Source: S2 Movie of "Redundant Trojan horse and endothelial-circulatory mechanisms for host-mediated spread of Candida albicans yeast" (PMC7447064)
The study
The authors inject the fungus Candida albicans into the yolk sac of zebrafish larvae at about 32 h post fertilization, image living, anaesthetised fish by confocal microscopy, and test which host cells and processes affect where the yeast go.

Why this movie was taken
It is an independent repeat of a time-lapse following phagocytes and yeast around the infection site. The larva is Tg(mpeg1:GAL4/UAS:nfsb-mCherry)/Tg(mpx:EGFP): macrophages are red (mCherry), neutrophils green (EGFP). The fungus is a yeast-locked strain; cyan is presumably its far-red fluorescence, but the caption does not give the colour key, and some diffuse cyan may be background. The fish was chosen because phagocytes had been scored at the infection site at 24 h post infection. Top panel: fluorescence; bottom panel: the same field over transmitted light. Filming began about 32 h post infection; the printed clock runs from 36 s to 7 h 57 min (caption: 7 h). Scale bar length is not stated.

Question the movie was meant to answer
How do macrophages and neutrophils behave around the yeast over several hours, and does the position of cells or yeast change?

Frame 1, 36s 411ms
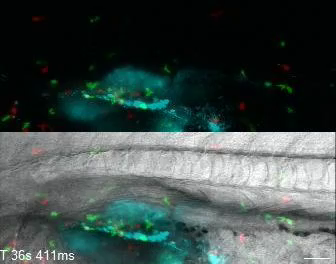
The system is a larval zebrafish in its third day (about 64 h post fertilization), carrying a local infection beneath the trunk, below the notochord with its large vacuolated cells. The Candida is yeast-locked, so it should bud without making the hyphae that normally let it push through tissue, and any long-distance movement would need another route, such as blood flow or carriage inside host cells. Larvae of this age rely on innate immunity. Macrophages (mpeg1-driven mCherry) engulf microbes and can carry them, while neutrophils (mpx-driven EGFP) crawl quickly toward inflamed tissue and kill by phagocytosis, oxidants and granule release. The movie asks whether these cells stay, leave or shift the yeast.

By now the infection is established and the host has responded. Yeast are packed into an elongated band along the upper yolk region, with smaller clusters and specks toward the tail. Neutrophils cluster along that band, some overlapping the yeast signal, with fewer macrophages among them; other phagocytes of both types are scattered through surrounding tissue. Overlap in this view cannot tell engulfed yeast from yeast lying above or below a phagocyte. The smooth haze around the band may be out-of-focus yeast or gut and yolk background, so I would not count it as fungus.

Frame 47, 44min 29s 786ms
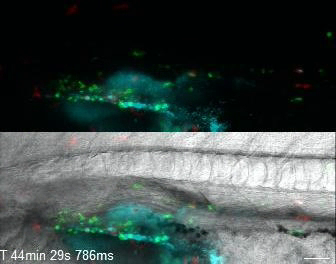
Neutrophils are gathering at the infection while the main mass of yeast stays in place and only begins to creep. Over these 44 minutes their signal builds up along the head end of the yeast band, with a loose group just above it. The tailward half works differently: the neutrophils overlapping it early on are largely gone by about 22 minutes, then others line it again, especially at its tail end. The cluster is therefore probably a changing population, with cells arriving, probing and leaving, drawn by fungal products and host chemoattractants. Part of the loose group, a spray of small EGFP profiles, was absent a minute earlier and may be a fast cell caught repeatedly in one z-stack.

Some phagocytes already carry yeast-like signal away from the deposit. A strongly positive neutrophil just beyond the head end crawls off between 17 and 31 min. Another sweeps headward beneath the notochord, covering about two scale bars in one minute near 13 min, fast enough to suggest blood flow. From 36 min a macrophage with a yeast-like centre moves headward there too. The densest yeast slips headward by only a fifth of a scale bar, and the tailward cluster holds, so this traffic has not dispersed the bulk of the fungus.

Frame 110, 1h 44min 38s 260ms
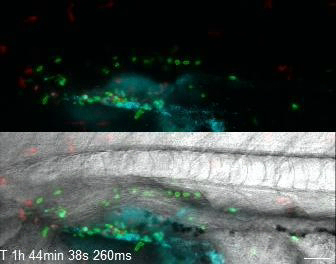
Neutrophils keep turning over around a fungal deposit that is slowly shifting and starting to thin. The loose group above the head end of the band thins. By about 1 h 34 min another group gathers just beyond that end, and ten minutes later it has spread into separate cells, while a persistent core still lines the band. Its densest, tailward yeast has slid headward by about a third of a scale bar and its brightest area is shrinking where neutrophils line it; uptake, killing or a change of depth could each contribute. The tailward cluster stays in place.

Phagocytes also move yeast-like signal along the strip beneath the notochord, where the axial vessels run. The macrophage with a yeast-like centre continues headward, covering more than three scale bars in about 25 minutes, until 1 h 01 min. From 51 min a yeast-like speck without visible host marker drifts the same way; a neutrophil meets it at about 1 h 05 min and both travel headward. After 1 h 20 min only the neutrophil is seen, with yeast-like signal at its centre, so uptake is likely but overlap possible.

The spaced EGFP row beneath the notochord is present only at this time point, not a minute before, which favours a fast cell caught repeatedly over mass recruitment. A few macrophages overlap the middle of the band.

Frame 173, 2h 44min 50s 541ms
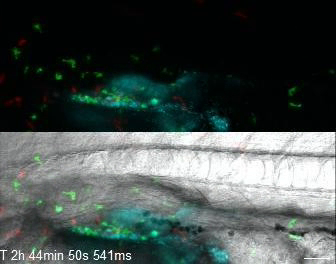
Neutrophils keep patrolling around a core that stays on the fungus, while the fungal band loses much of its brightness. Those between the head end of the band and the notochord change position and shape from one time point to the next, many branched or elongated as crawling cells should be, while EGFP remains dense along the band. The brightest yeast area in its tailward half has fallen to about a fifth of its early size, and what is left has slid headward by more than half a scale bar in all. The notochord does not move with it, so the deposit or yolk surface is shifting beneath the trunk. Phagocyte killing, uptake or a change of depth could explain the dimming. The tailward cluster edges slightly dorsally.

The EGFP row beneath the notochord was gone a minute later, and shorter rows appeared farther tailward near 2 h 12 and 2 h 14 min, again favouring fast cells, perhaps in blood.

A macrophage settles near the tail end of the band from about 1 h 55 min, shifting slightly toward the yolk.

Yeast-like specks without a visible host cell also lodge briefly away from the deposit: one at the ventral edge of the notochord from about 2 h 05 to 2 h 09 min, another below it from 2 h 12 to about 2 h 18 min. They could be free yeast or yeast in an unseen cell, perhaps delivered by blood.

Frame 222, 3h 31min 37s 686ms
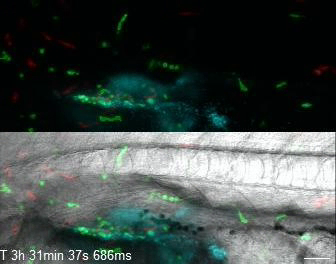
Neutrophils still move around the infection much faster than the fungus shifts, and the tailward half of the band has now lost nearly all its bright yeast. The band has slid headward by about 0.7 scale bar since filming began and is slowing; the tailward cluster has risen dorsally by about a quarter. What remains bright looks increasingly like separate cell-sized patches overlapping neutrophils, probably some of it ingested, though EGFP crosstalk could add to the overlap.

Above the head end, two neutrophils come together by about 3 h, lie side by side, and leave one elongated cell by 3 h 24 min. Not all roam: one beneath the notochord holds its place from 2 h 52 min onward. At the close, an elongated EGFP profile crosses the notochord and an evenly spaced row reappears below it; both are new since a minute before, and the row again fits a fast cell caught in successive z-slices. The crossing cell probably lies over the notochord, since leukocytes did not enter it in an infection study (PMC4073276).

A macrophage surrounding a dark body creeps headward along the upper edge of the band, covering about one scale bar. The body stays with it throughout, so it is probably ingested pigment rather than chance overlap. The macrophage by the tail end of the band also turns headward, from about 3 h 10 min.

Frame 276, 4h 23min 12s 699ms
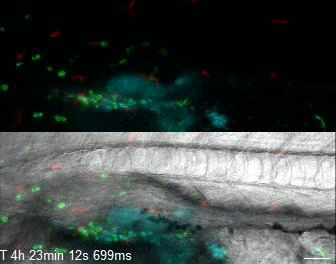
Neutrophils withdraw from the tailward half of the band as its bright yeast disappears, and concentrate on the headward half. EGFP along the tailward half falls to roughly a quarter between about 3 h 30 and 3 h 50 min, and bright yeast there is essentially gone by 3 h 53 min. Loss of the local stimulus would explain this departure, though a change of depth could dim both. The band has nearly stopped sliding headward.

Neutrophils first fan out over the tailward trunk, but by 4 h 14 min few remain there. At the head end of the band a short chain gathers just above it at 4 h 06 min, then others appear below. Their branched outlines suggest active crawling, with macrophages repeatedly alongside. The long-stationary neutrophil beneath the notochord still has not moved, while the EGFP profile crossing the notochord was gone a minute later.

A macrophage dorsal to the yolk pauses until 3 h 57 min, creeps headward, then stops again, showing slower, intermittent migration.

Two neutrophils away from the band have pale centres but are weak carriage candidates, because their signal lies within the spread of other neutrophils. One toward the head has barely moved since about 1 h 50 min. The other, far tailward, occupies a site lined with neutrophils since about 37 min, then crawls toward the yolk edge from about 4 h 02 min.

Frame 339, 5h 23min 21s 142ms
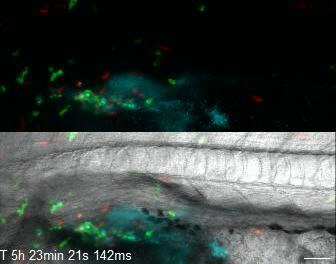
Even long-settled phagocytes prove able to leave. The neutrophil beneath the notochord stays put until about 4 h 35 min, shifts a little tailward, then at 4 h 45 min stretches and crawls dorsally across the level of the notochord, covering more than one scale bar by 4 h 54 min. Its long pause was therefore reversible. A macrophage beside it travels steadily tailward under the notochord until 4 h 52 min, then lingers and drifts slightly back, while another creeps headward below the notochord.

A clearer carriage candidate appears just beneath the notochord toward the tail: a strongly yeast-positive neutrophil parks there from 4 h 40 to 4 h 45 min. By the next minute a similar cell lies well over a scale bar headward, then is lost. Such jumps fit arrest and release in the bloodstream, though tracking across them is uncertain. The far-tailward candidate crawls out of the field at the yolk by about 4 h 28 min.

Neutrophils remain packed on the headward half of the band, and branched ones keep collecting beyond that end, where one has a yeast-like centre by the close. One neutrophil touches the tailward yeast cluster at 4 h 58 min and moves on. Another crosses the yolk toward it, but turns dorsally by about 5 h 17 min without arriving. The cluster keeps its shape and the dimmed band its position.

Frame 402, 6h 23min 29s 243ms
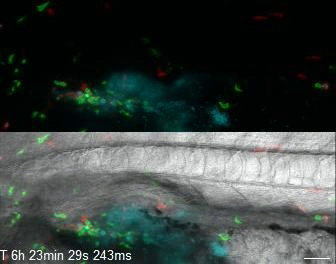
Macrophages are now gathering at the head end of the band and making long directed journeys elsewhere. Their signal among the headward neutrophils rises clearly after about 6 h, a later arrival than the neutrophils'. The two clearest travellers run in opposite directions. The macrophage beneath the notochord moves tailward through 6 h 03 min. Another, starting by the yolk near the tail, lingers until about 5 h 43 min, then travels headward with increasing speed along the gut-yolk region, reaching the pigment just above the band by the close. Opposite routes suggest that local cues and tissue paths guide each cell, rather than one shared pull toward the fungus. A pale spot shows in the headward traveller for only about two minutes near 6 h 10 min, too briefly to count as carriage.

Two other macrophages hold yeast-like signal more convincingly. One enters at the head edge, dorsal to the notochord, by 5 h 54 min, shifts back and forth, and partly leaves the field. The other appears far tailward within one minute at 6 h 13 min, elongated, then rounds up and stays, with a neutrophil beside it at the close. So abrupt an arrival fits delivery by blood, but its origin is unseen.

A neutrophil overlaps the tailward yeast cluster from 6 h 04 to 6 h 07 min, and another lies at its edge at the close, yet the cluster holds its shape and place.

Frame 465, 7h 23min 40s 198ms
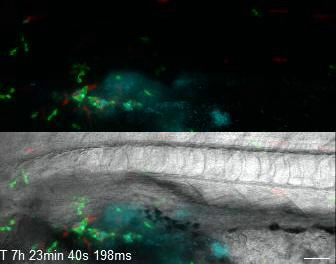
Neutrophils are concentrating more tightly at the head end of the yeast band while its tailward half keeps few of them, so retention is local. By 6 h 53 min a compact neutrophil clump has formed there, interwoven with macrophages, whose signal has begun to fall. Elongated neutrophils line up dorsal to it at 6 h 43 min and again at the close; whether they are joining or leaving is unclear. One farther headward climbs dorsally from 6 h 53 min, so not every nearby neutrophil is drawn in. Neutrophils also overlap the tailward yeast cluster near 6 h 58 and 7 h 08 min, and each time it keeps its shape.

The macrophage above the band pauses, then turns toward the yolk, crossing the dim tail end of the deposit by 7 h 03 min before being lost, without visibly displacing yeast.

The macrophage dorsal to the notochord near the head re-enters the field at about 6 h 37 min and creeps tailward by about one scale bar, slowing late. A yeast-like signal stays at its trailing end throughout, as contained yeast should, but where it was taken up is unseen. The far-tailward macrophage loses its surrounding mCherry, and what remains of its mCherry and yeast-like spot then fade together by about 7 h, which could mean death or movement out of depth. The tailward cluster stays put, and the band stays dim.

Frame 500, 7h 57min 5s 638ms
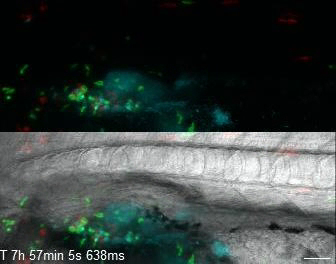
Neutrophils end the movie still massed on the head end of the yeast band. The clump is compact and mixed with macrophages, but short processes and elongated cells are still visible around it at the close, so these neutrophils are probably alive and probing, even though some look rounded. Macrophages just headward of it are mostly rounded by then. Only a few discrete bright yeast patches remain in the band, lying within or against the clumped phagocytes, as ingested fungus would.

Movement continues elsewhere. The neutrophil that had climbed dorsally has probably turned back, ending nearer the yolk. A macrophage along the top of the notochord runs headward from 7 h 35 min to 7 h 51 min, then slips back. At the close, two neutrophils lie between the band and the tailward cluster, so retention at the head end is not absolute.

The macrophage carriage candidate near the head now barely moves and keeps its pale spot; a neutrophil farther headward has a fainter one that could be overlap or crosstalk. Over nearly eight hours the densest yeast slid headward and lost most of its brightness, while the tailward cluster rose slightly and dimmed in place. Some phagocytes probably carry yeast away, but only in small amounts. Without following uptake at the deposit, this cannot show whether phagocytes are needed for spread.

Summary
In this larva, innate phagocytes converge on a local Candida infection while constantly exchanging, and the main yeast deposit shifts and fades beneath them. At the start, neutrophils already line an elongated yeast band on the upper yolk, with few macrophages among them. Over the first 1 h 44 min neutrophils gather, thin and regroup, so the cluster is probably a changing population drawn by fungal and host signals. The band's dense tailward part slides headward by about three quarters of a scale bar, mostly in the first 3 h 30 min, and its bright yeast is gone by about 3 h 53 min. Neutrophils leave that part between about 3 h 30 and 3 h 50 min; the share of band EGFP on the headward half rises from about half to more than four fifths. One neutrophil beneath the notochord stays put from 2 h 52 min to about 4 h 35 min, then crawls off dorsally. Macrophages build up at the head end later, most clearly around 6 h 10 to 6 h 40 min, and a compact mixed clump is present by 6 h 53 min and persists.

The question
The movie answers this partly. Both cell types arrive, linger and leave, and neutrophils concentrate at the head end of the band. The yeast are not fixed: the band moves headward relative to the notochord, which suggests that the deposit or yolk surface shifts, and the tailward cluster rises by about a third of a scale bar while dimming by roughly half. No phagocyte is seen hauling the deposit. Small-scale carriage is likely. Macrophages with a distinct yeast-like signal travel beneath the notochord (36 min to 1 h 01 min) and near the head (6 h 37 min onward), and strongly positive neutrophils move there in jumps that suggest blood flow (about 9 to 16 min and 4 h 37 to 4 h 46 min). Fainter pale centres in other neutrophils may be crosstalk. Uptake at the deposit was not followed, and one fish without depletion cannot show whether phagocytes are needed for spread.

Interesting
1. The tailward part of the band loses its bright yeast, and the remaining bright patches mostly overlap phagocytes. Neutrophils may be ingesting and killing yeast there. The dimming is clear, the cause uncertain: the cluster and haze dim too, so bleaching or depth change contributes, but the band loses much more. Test with full z-stacks, a yeast viability reporter, and neutrophil-depleted or unilluminated larvae.

2. Neutrophils mass at the band's head end but only briefly visit the tailward cluster (4 h 58 min, 6 h 04 min, 6 h 58 min, 7 h 08 min). The two deposits may differ in exposed fungal wall, accessibility or attractants such as LTB4, which organizes neutrophil swarms in damaged tissue (PMC7372224). I am fairly sure of the pattern, not the cause. Test with glucan staining, dead-yeast deposits and blocked chemoattractant receptors.

3. Yeast-like signal turns up abruptly beneath the notochord, with or without a visible host cell: a bare-looking speck is joined by a neutrophil near 1 h 05 min, another lodges from 2 h 12 to about 2 h 18 min, and a macrophage appears far tailward within one minute at 6 h 13 min. Blood may deliver both loaded phagocytes and free yeast. Confidence is moderate for the sightings and low for the route. Test with a vessel marker, faster stacks, blocked flow and photoconvertible yeast.

